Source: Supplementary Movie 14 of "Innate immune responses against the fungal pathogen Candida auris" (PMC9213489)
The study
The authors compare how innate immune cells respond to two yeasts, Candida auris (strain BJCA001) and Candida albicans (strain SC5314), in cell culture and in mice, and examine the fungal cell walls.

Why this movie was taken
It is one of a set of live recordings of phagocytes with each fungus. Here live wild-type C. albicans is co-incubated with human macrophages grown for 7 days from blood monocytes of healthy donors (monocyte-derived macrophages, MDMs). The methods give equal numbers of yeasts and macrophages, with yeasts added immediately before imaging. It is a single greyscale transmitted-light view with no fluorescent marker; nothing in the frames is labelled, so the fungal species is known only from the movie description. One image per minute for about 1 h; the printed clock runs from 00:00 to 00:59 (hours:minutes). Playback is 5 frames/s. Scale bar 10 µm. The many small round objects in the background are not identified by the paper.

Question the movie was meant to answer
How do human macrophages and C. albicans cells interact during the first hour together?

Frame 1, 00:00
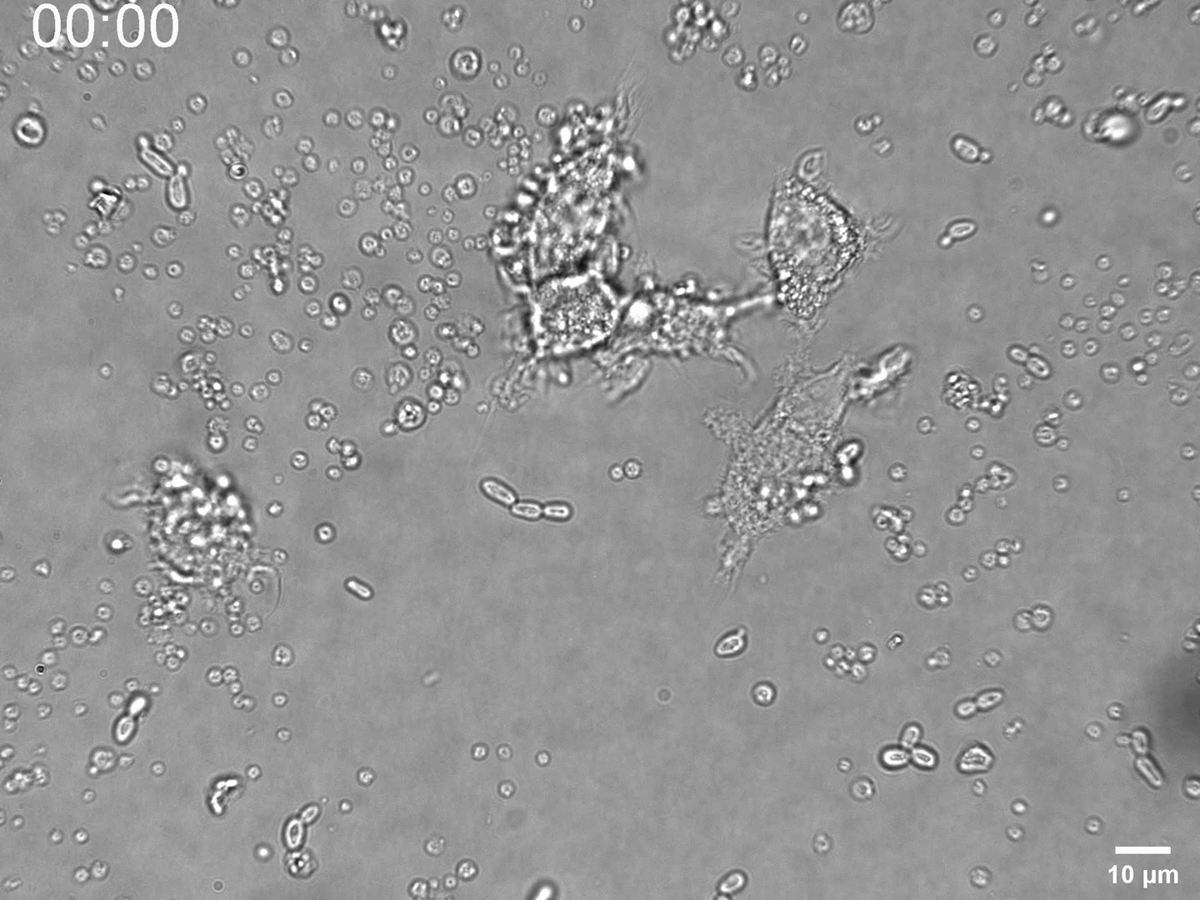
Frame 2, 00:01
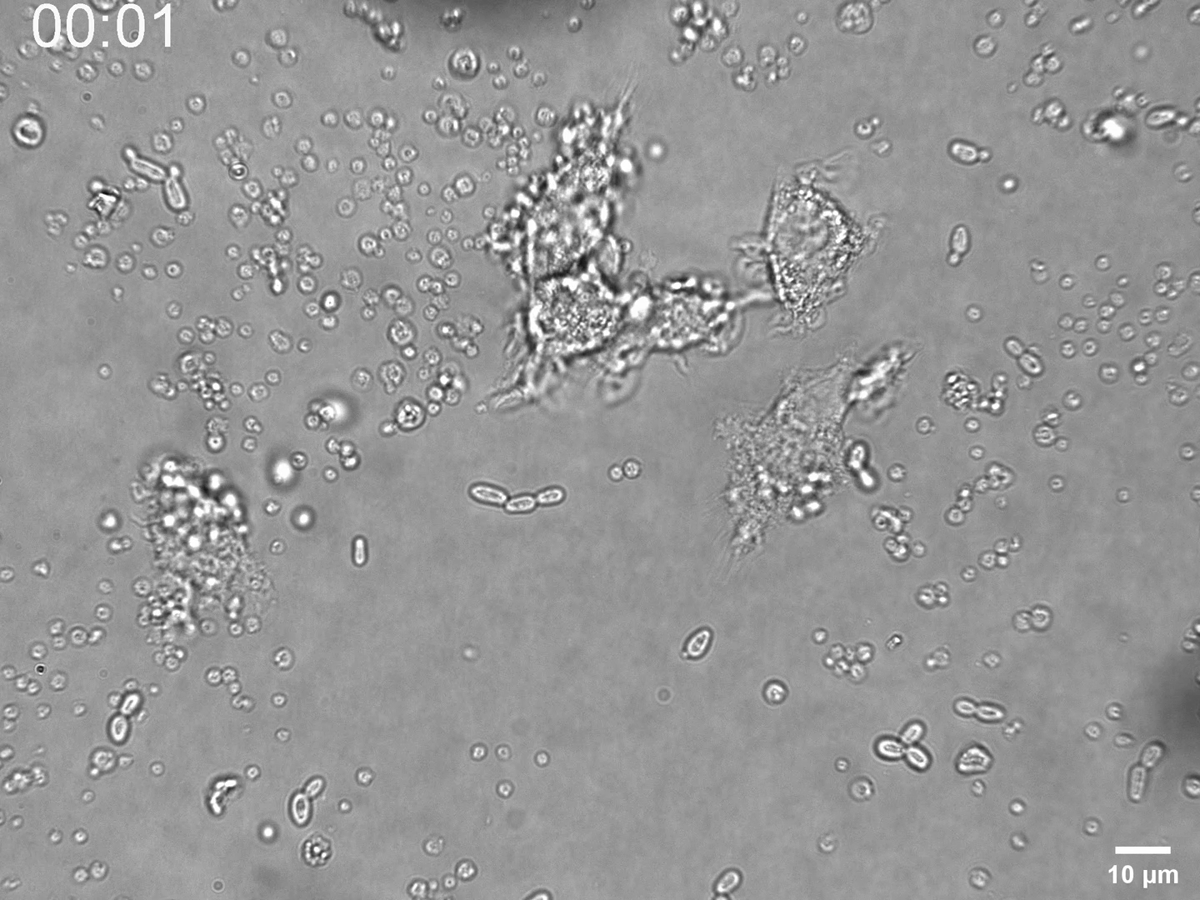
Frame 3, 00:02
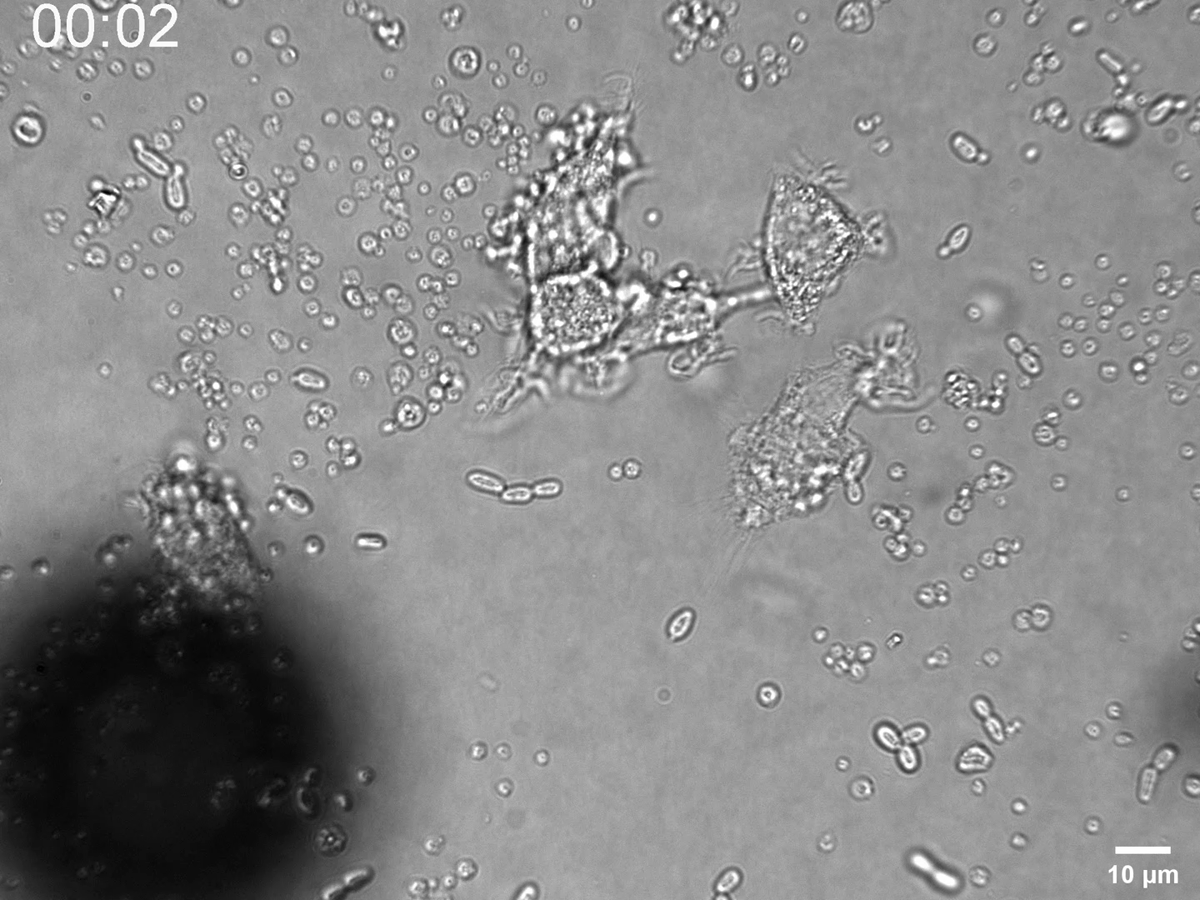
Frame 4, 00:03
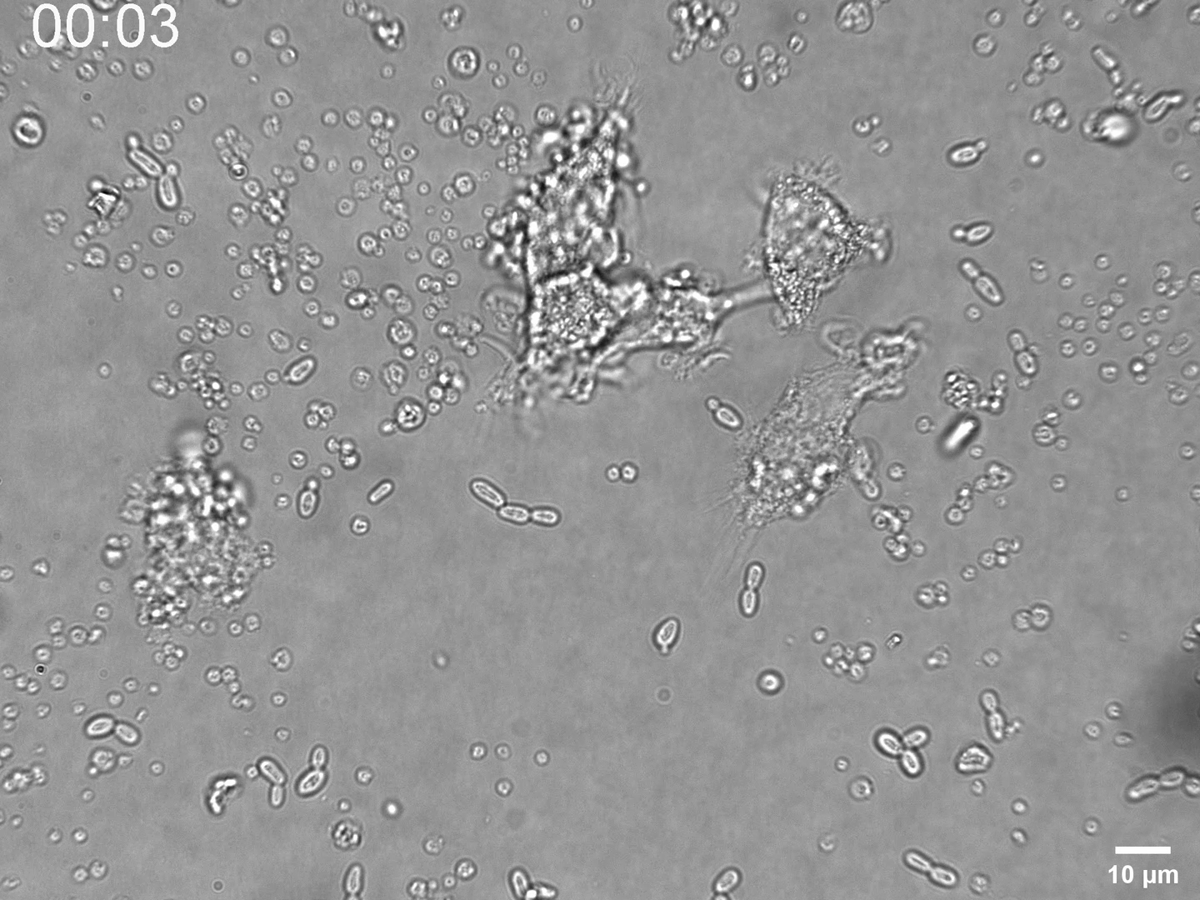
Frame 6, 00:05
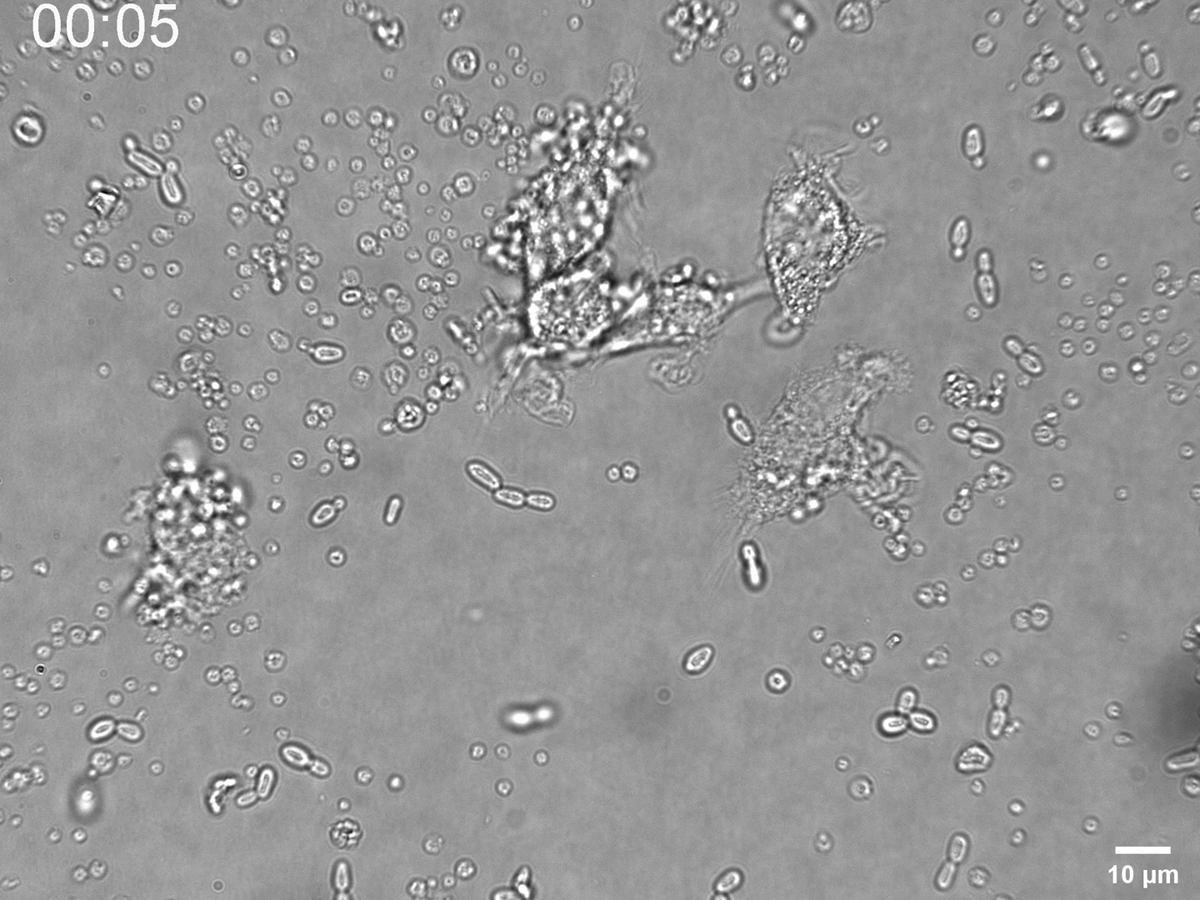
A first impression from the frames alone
Yeasts described as wild-type C. albicans only bud for an hour, which puts the species label in doubt. Seen: by 00:59 many free yeasts carry rounded new cells and form V-shaped or branched chains, and none shows a parallel-sided germ tube. Established: wild-type C. albicans usually makes germ tubes within about an hour in warm serum-containing medium, while C. auris grows mainly as yeast under such conditions. Carried over from my notes: companion macrophage movies described as C. auris show germ tubes, while those described as C. albicans show budding chains. Inference: the species descriptions of the macrophage movies may be exchanged. Otherwise the medium, temperature or inoculum suppressed filamentation here. This decides which fungus every uptake event belongs to.

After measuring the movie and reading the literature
Fungus names swapped between the paper's movie files
The yeast in this movie only buds because it is almost certainly Candida auris: the paper's own figure shows the same field labelled C. auris, so the movie description, not the fungus, is odd.

Three tests that would settle the species could not be run: a species-specific marker, the original file names, and a blind germ-tube count. What follows rests on morphology and on the paper's own figure labels.

The first reader saw free yeasts that only bud for an hour in a movie described as wild-type C. albicans, and suspected exchanged names. Both parts hold up.

At 00:59 about twenty free yeast groups are chains or forks of ovoid cells with a pinch at each junction, and none has a germ tube. One cluster grows from three cells to six cells or large buds, so the fungus was growing. Width dips repeatedly along 3 of 3 traced chains (CV 0.18-0.25, the highest inflated by one detection failure), but stays even along 3 of 3 projections in Movie 13, described as C. auris (CV 0.04-0.08). The lines were hand-picked.

The reversal appears in 6 of 6 phagocyte movies seen. Movies 11, 13 and 17, described as C. auris, show germ tubes; Movies 12, 14 and 18, described as C. albicans, show budding. It is not perfectly uniform: a budding pair in Movie 13 has no long tube at 00:59, and Movie 18 has few groups and, at the start, one cell with a short thin tail.

The decisive evidence is in the figures. Supplementary Fig. 6a shows this very field in the row labelled BJCA001, the C. auris strain, and the Movie 13 field under SC5314. Fig. 2f and Supplementary Fig. 6g reverse the other two pairs. That the descriptions contradict the figures is seen; that the descriptions are the wrong side is inferred, because morphology sides with the figures in 3 of 3 pairs and with Supplementary Fig. 5g.

A second slip: in the BJCA001 row of Supplementary Fig. 6a the '30 min' panel fits frame 60 (4.3 px rms against 22.9) and the '60 min' panel fits frame 31 (5.4 against 25.9). Only these two panels were measured; other fields were matched by eye.

The consequence is limited. There is no sign here that C. albicans was held as yeast or that C. auris made germ tubes. If the plots follow the figure labels, which is likely but not shown, the conclusion of lower C. auris uptake is untouched. Anyone re-scoring these six movies by their descriptions would assign uptake to the wrong fungus. I found no correction in the searchable literature, but could not check the publisher's page. I make no claim about Movies 1-10, 15 or 16.

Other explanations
(1) Correctly described SC5314 kept as yeast by medium, temperature or inoculum: about 2%. Against: the same field is labelled BJCA001 in Supplementary Fig. 6a, and C. auris would have to make germ tubes in the paired movies. Medium and temperature of this very recording were not verified beyond the Methods. (2) Descriptions right and figure labels wrong: about 1%. Against: morphology in 3 of 3 pairs agrees with the figure labels. (3) Filamentation-competent BJCA001 in Movies 11/13/17: about 1%; the paper describes such a form, but labels those fields SC5314. (4) Focus or occlusion hiding tubes: excluded only for the in-focus free yeasts.

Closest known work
Nearest: PMC9213489 itself (opened): same fields, figure labels give the species I infer; it does not mention that its movie descriptions say the opposite, which is what is left as new. PMC4238376 (opened): live phagocytosis of three other Candida species, says C. albicans rapidly forms hyphae; no C. auris. PMC6106086 (opened for search words): time-lapse of neutrophils with C. auris and C. albicans; no morphology statement retrieved. PMC6384714 (abstract opening only): C. auris grows as yeast or pseudohyphae, not true hyphae. PMC3305454 (abstract only): video of C. albicans phagocytosis and morphogenesis; no C. auris.

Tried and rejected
Automatic segmentation merged yeasts with debris and macrophages and missed faint cells, so widths were hand-traced and groups counted by eye. Viewing Movies 1/2 was refused; Supplementary Fig. 5g was used instead. Movies 15/16 were not opened because the five-movie limit was spent. Supplementary Fig. 6b, c sample numbers in plot and legend may not agree, but the page was too coarse to count points; no claim. No tool calls were left after the first submission for further figures.

